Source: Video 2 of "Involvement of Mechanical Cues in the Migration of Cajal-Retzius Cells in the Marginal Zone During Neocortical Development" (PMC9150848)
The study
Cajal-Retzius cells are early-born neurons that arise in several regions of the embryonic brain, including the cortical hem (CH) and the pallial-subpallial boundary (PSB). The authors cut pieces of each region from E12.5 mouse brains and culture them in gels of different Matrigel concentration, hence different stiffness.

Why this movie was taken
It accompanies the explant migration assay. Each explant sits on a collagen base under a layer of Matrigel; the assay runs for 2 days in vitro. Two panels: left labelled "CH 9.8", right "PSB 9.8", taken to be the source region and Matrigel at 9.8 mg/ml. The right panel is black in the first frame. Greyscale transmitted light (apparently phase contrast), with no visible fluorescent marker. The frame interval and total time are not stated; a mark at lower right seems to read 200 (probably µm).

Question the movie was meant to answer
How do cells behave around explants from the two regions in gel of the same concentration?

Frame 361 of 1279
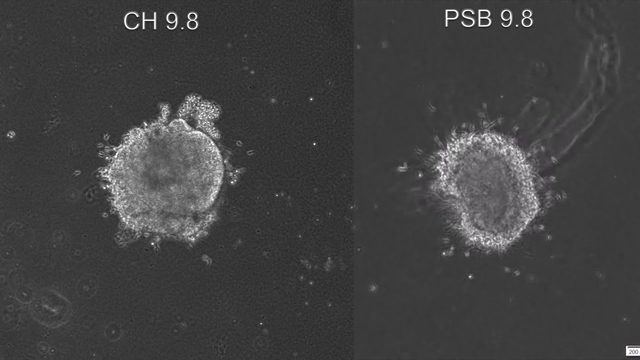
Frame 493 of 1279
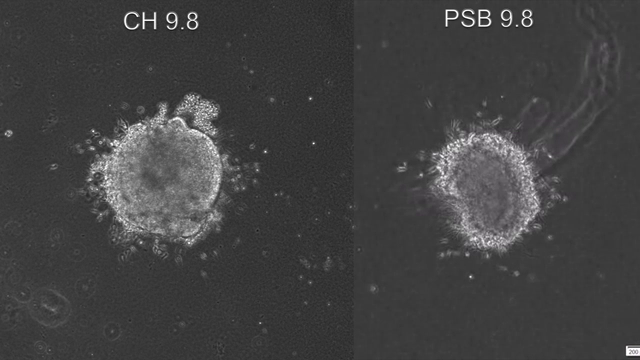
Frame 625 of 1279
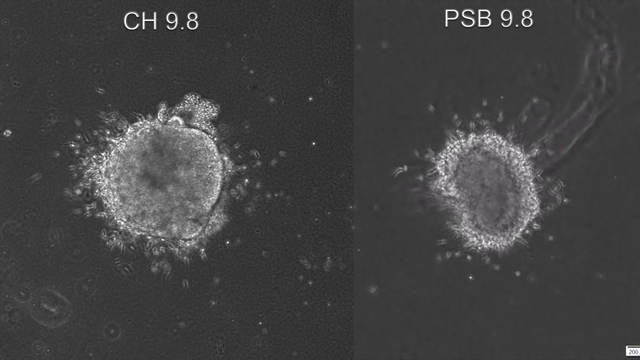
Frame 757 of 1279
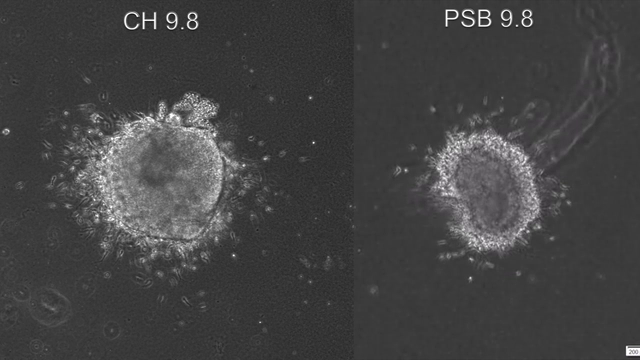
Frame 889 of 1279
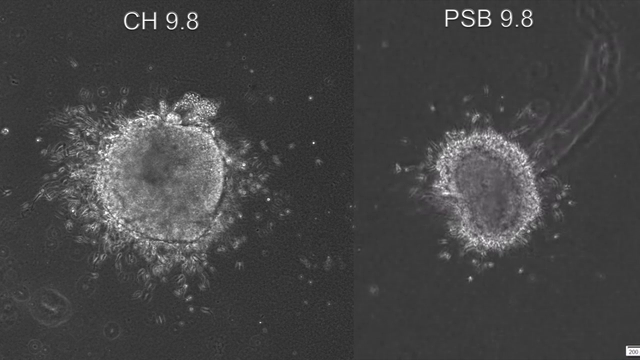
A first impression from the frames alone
Boundary cells stay polarised outward without travelling. Seen: spindle bodies and spikes in the boundary fringe point outward from its first appearance to the end, and outlying cells change shape and place, yet the thick fringe hardly widens while the hem halo expands many cell lengths. The cells are therefore not inert. Established: neuronal migration needs both a leading process and actomyosin-driven advance of the nucleus, and the two steps can be uncoupled. Inference: in this gel boundary cells may extend and orient but fail at nuclear advance, or remain held by rear adhesion to neighbours. Nuclear confinement by dense gel, strong cohesion and early exhaustion of the motile cells predict different subcellular behaviour, so this is more informative than 'they migrate less'.

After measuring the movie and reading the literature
Boundary fringe stays still; outside cells creep outward
In the denser gel the bright rim of the one boundary explant filmed stays almost still and points outward only weakly at its outer edge, while some cells outside it move slowly away (14 of 76 tracks), which fits the paper's own finding of weaker migration and does not show cells reaching out and failing to pull their bodies along.

The claim was that boundary (PSB) fringe cells stay polarised outward without travelling, hinting that processes extend while nuclei fail to advance. The decisive test cannot be run: there is no nuclear or membrane marker. Rim turnover also cannot be scored, because the automated departure count fails even in the dispersing hem (CH) explant (2 against 5).

The still fringe is real in this one explant. Body plus rim grew 7% in radius, against 42% in the hem, whose value includes halo. Of 1380 fringe patch matches, 2 moved outward by 2 px or more and none inward; in the hem fringe 129 of 1959 moved outward. That test keeps only patches that still match, but texture persistence agrees: 0.59 in the PSB fringe against 0.04 in the hem.

Polarity is weak rather than sustained throughout. Against an edge-matched null, the first 8 px outside the rim show a radial excess of 1.2 to 2.5 standard deviations, increasing with time; the whole rim band shows none. The softer-gel PSB explant is plainly radial on the same measure.

Lack of travel is wrong for cells outside the rim. Of 76 tracks, 14 moved over 10 px outward and one inward, at about 0.4 to 0.5 of the hem speed; 61 did not move that far. Independent patch flow gives mean outward shifts of 0.36 and 0.65 px per six samples, with the fringe at -0.02. Counts 30-60 px out rose from 7.2 to 13.2 without inner loss. That these cells came from the rim, and are Cajal-Retzius cells, is inferred.

Video 1 repeats the weaker PSB dispersal, but its fringe widens by 21%. With one explant per condition this cannot be assigned to gel density. The 9.8 PSB panel also opens with its fringe already formed, whereas the hem opens nearly bare.

The best explanation is ordinary weak migration, filmed late, about 70%. The step from a still rim to moving neighbours speaks against a uniformly lower speed and leaves cohesion or retention as a plausible contributor, untested. The source reports the main contrast (113.4 against 72.86 um at 9.8 mg/ml), weaker PSB traction, attached PSB strands in Fig 1I and shorter PSB migration in slices (Fig 4). Uncoupling of process extension from nucleokinesis is known in cortical projection neurons after cadherin perturbation. What remains new is a description of one explant; failed nuclear advance as the main cause I put at 8%.

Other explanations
(1) Reader's reading, process extension with failed nuclear advance. For: rim is still (2 of 1380) and the first 8 px outside show a weak radial excess (1.2 to 2.5 sd). Against: no radial excess over the rim as a whole; bodies outside advance in the same gel (14 of 76); not testable without nuclei. About 8% as the main cause.
(2) Rear adhesion or cohesion of the fringe. For: still rim beside moving outside cells; PSB fringe at 7.8 also nearly still inside while its spikes lengthen; attached radial strands in Fig 1I. Against: no adhesion test; a non-motile or non-CR rim gives the same picture. About 30% as a contributor.
(3) Late start or early exhaustion. PSB panel opens with a fringe and detached cells, CH with little halo. Could account for part of the contrast; exhaustion disfavoured as the outer count still rises (7.2 to 13.2). About 40% as a contributor.
(4) Glial fibres, axons or debris as the spikes: not excluded in the rim, where 2 of 1380 patches move; the static strand sector was excluded from the counts. About 15% for a substantial share.
(5) Turnover with replacement in the rim: shell counts rise without inner loss, but high texture persistence (0.59) argues against fast turnover. About 15%.

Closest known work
Nearest opened: PMC9150848 (source). Same: explants, gel, CH over PSB ranking, shorter PSB distance in denser gel. Left as new: only a description, in one explant, of a nearly still rim beside slowly departing outside cells.
PMC4920171 (opened): cadherin perturbation spares leading-process extension but disrupts nucleokinesis. Same: the proposed uncoupling. Differs: radially migrating projection neurons, molecular perturbation, no gel.
PMC7490296 (opened by keyword search, no passage returned; abstract): review of process extension and body translocation as separate force steps.
Barber et al. 2015 Curr Biol (not opened; through the source Discussion): CH about 18-20% faster than PSB at E10.5, linked to VAMP3.

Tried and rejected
First orientation and outlier counts: dominated by the explant edge, with the halo swallowed by the mask and debris included; replaced. A shuffled null alone ignored edge bias; an edge-matched speckle null was added, and it changed the polarity verdict from 'not measurable' to 'weak at the outer edge'. Median straightness 0.5 against 0.96: came from near-stationary tracks; for movers 0.90 against 0.95. Automated rim departures: too few even in CH, fails its control. The far-object control in the PSB panel has only 3 tracks and carries little weight.

